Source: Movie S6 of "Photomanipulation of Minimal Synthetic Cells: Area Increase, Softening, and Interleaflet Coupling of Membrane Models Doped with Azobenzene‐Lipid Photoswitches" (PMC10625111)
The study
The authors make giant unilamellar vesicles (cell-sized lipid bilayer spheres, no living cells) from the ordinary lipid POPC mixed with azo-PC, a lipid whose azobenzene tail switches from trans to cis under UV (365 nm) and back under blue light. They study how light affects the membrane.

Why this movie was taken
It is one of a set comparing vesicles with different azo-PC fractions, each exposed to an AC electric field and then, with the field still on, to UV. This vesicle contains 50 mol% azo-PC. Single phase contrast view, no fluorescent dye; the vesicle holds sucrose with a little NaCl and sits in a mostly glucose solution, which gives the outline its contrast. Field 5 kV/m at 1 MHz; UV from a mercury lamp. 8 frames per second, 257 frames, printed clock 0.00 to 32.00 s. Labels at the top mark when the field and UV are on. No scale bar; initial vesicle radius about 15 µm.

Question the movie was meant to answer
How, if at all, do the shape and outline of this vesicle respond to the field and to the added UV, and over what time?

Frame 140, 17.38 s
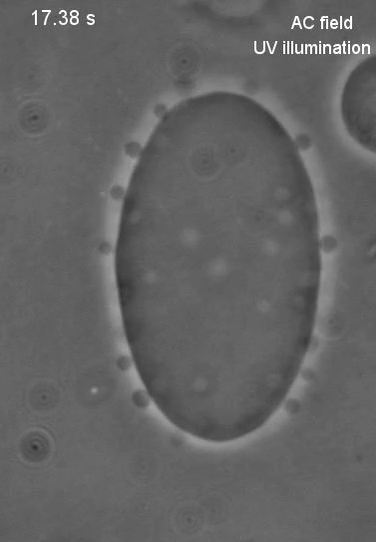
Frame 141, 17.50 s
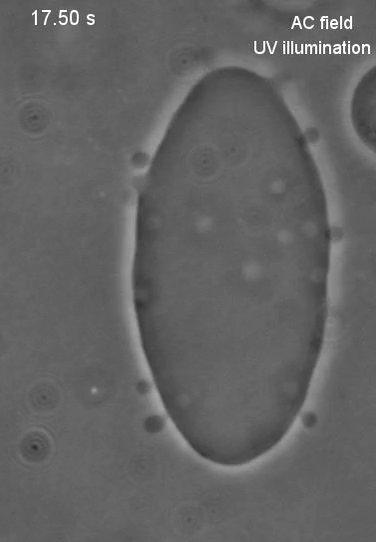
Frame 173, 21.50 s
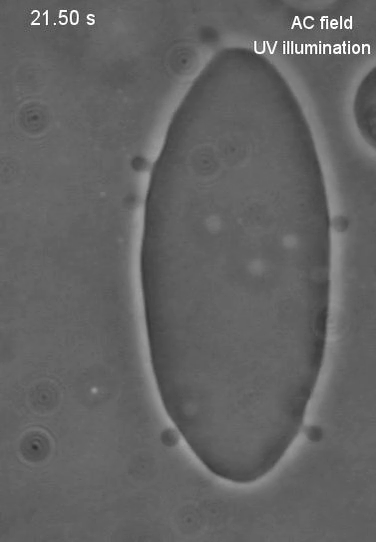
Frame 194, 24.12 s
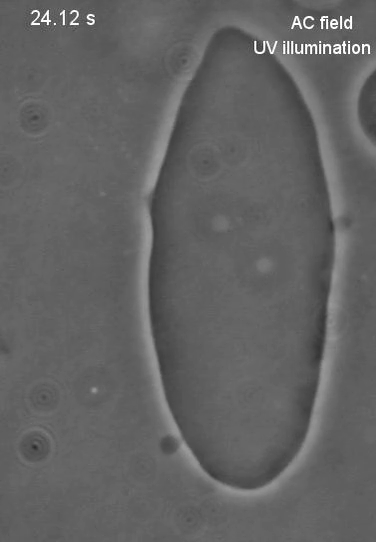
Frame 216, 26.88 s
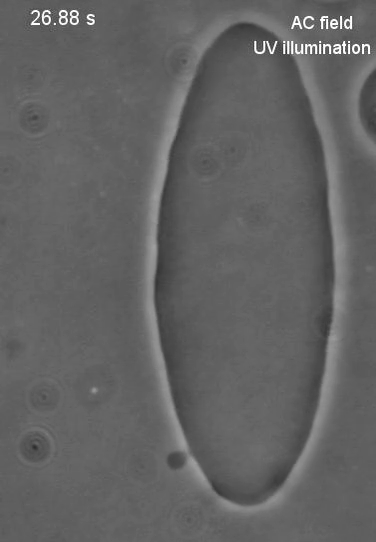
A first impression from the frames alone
Buds disappear sequentially, with at least one smaller bud going before a larger neighbour, as a falling spontaneous curvature would predict. Frames: of the adjacent lower-left pair, the smaller bud vanishes by 21.25 s, while the larger one survives until about 30 s and is the last visible bud. Other buds go one at a time between about 20 and 27 s. Established theory: a closed neck is stable only while spontaneous curvature exceeds a threshold set by the bud and body curvatures, so smaller buds need a higher value. Inference: if UV creates a positive spontaneous curvature that then decays, small buds should open first and the disappearance times would read out its decay. Buds about 2 µm across would place the crossing near 0.5 per µm. The size-order evidence here is one clear pair, so this is a hypothesis, not a trend. It would replace unrelated neck barriers with one shared decaying variable.

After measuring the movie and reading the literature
Small light-made membrane buds tend to reopen first
After UV makes one artificial membrane sphere sprout about two dozen tiny buds, the buds merge back one at a time and smaller ones tend to go first (34 of 45 pairs among ten clearly measured buds), but the order is loose, the cause is untested, and a cut in the movie hides part of it.

What cannot be tested comes first. Spontaneous curvature and tension were not measured, no second vesicle with many closed buds is available, and the movie is cut between frames 140 and 141: the vesicle and its neighbour jump 10-13 px against a drift of 0.1-0.2 px per frame. About half the buds go there unseen, so no decay time can be read.

What is seen: UV throws out about two dozen micrometre buds, which return one by one as the neck widens and the bud flattens into the mother. The first reader's pair is right: a 1.66 um bud merges at 21.1 s, its 2.09 um neighbour at about 29-30 s.

Sizing the others gives a loose trend in this one vesicle. Among ten clear buds, 34 of 45 pairs go small first and 11 do not (Spearman 0.68, p=0.03; 0.75 by a model-free edge). Over all 15, 70 pairs agree and 34 do not (p=0.08). Rim buds alone are not significant (p=0.33-0.43), and dropping the largest bud leaves p=0.06-0.11. The cut offers a partly separate test: six rim buds lost were smaller than seven kept (6.8 against 8.2 px, p=0.014), or p=0.065 if one doubtful bud is reassigned; face buds gave p=0.25. Position and blur do not predict order.

Field-free Movie S2 agrees weakly: of three in-focus protrusions the smallest flattens first, the other two nearly together. Movies S1 and S3 cannot test it, and a 10% vesicle makes no buds.

Theory says a closed neck needs spontaneous curvature above the mean of bud and body curvatures, so a falling curvature opens small buds first; these rim buds put it near 0.65-0.52 per um. Tension at constant curvature can give the same order (inference), and the authors credit the field. Field-free return shows the field is not required, but does not exclude it here. The inversions show that a single sharp threshold is not enough.

The paper reports buds and their return, without order or a neck criterion (Figs 1-3, S1-S3). PMC6096984 already ties photoswitch bud size to curvature. What remains new is the measured loose order: a modest case of a known rule, worth uncut recordings of many vesicles, with and without a field.

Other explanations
1. Field-set membrane tension at constant m. Energy estimate (inference): stable while tension < 2*kappa*(2mR-1)/R^2, which also opens small buds first when R<1/m. For: the source says the field pulls buds back; elongation proceeds with bud loss. Against as sole cause: buds return field-free, and in S2 the smallest goes first. Not separable here. ~0.3.
2. Size-blind, random neck barriers. For: 11 of 45 clear pairs inverted; rim-only tests p=0.33-0.43; many subsets tried. Against: two size measures and the lost/kept comparison lean the same way. ~0.25.
3. Position or focus sets the order. Against: rho ~0 for both. <0.05.
4. Pinch-off or drift out of focus. Against: neck widening seen for all eight rim buds viewed frame by frame except that C's frame-by-frame crop missed it and is seen in checks. <0.03.

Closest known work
Nearest: PMC6096984 (opened at passages): giant vesicles with water-soluble F-azo bud under UV and retract buds under blue light; gives the neck condition 2m = 1/Ra + 1/Rb plus a non-local term, m about 1/(2.5 um). Same: photoswitch, out-buds, bud size tied to m. Differs: a single small bud on a mother, retraction by blue light, no order of loss among many buds in the passages read.
PMC10784401 (opened at passages): closed-neck stability and continuous neck opening; theory, implies small first.
PMC10625111 (source, opened): bud formation and re-adsorption only.
PMC9536078 (abstract opening only): light-driven shape change of azo-PC doped vesicles.
Left as new: only the measured, loose size order of bud return under continuous UV. Five searches found no report of it.

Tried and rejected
Position and focus as causes. Reading the 140->141 jump as a physical burst: it is a splice. Pre-cut face buds as a second lost/kept test: p=0.25, identities uncertain. Fits of f5, f6, f8, L and blurred rim buds 7 and 12 are unreliable. Not possible here: measuring m or tension, a decay constant across the cut, a replicate vesicle with many closed buds. One run returned nothing and was repeated in parts.

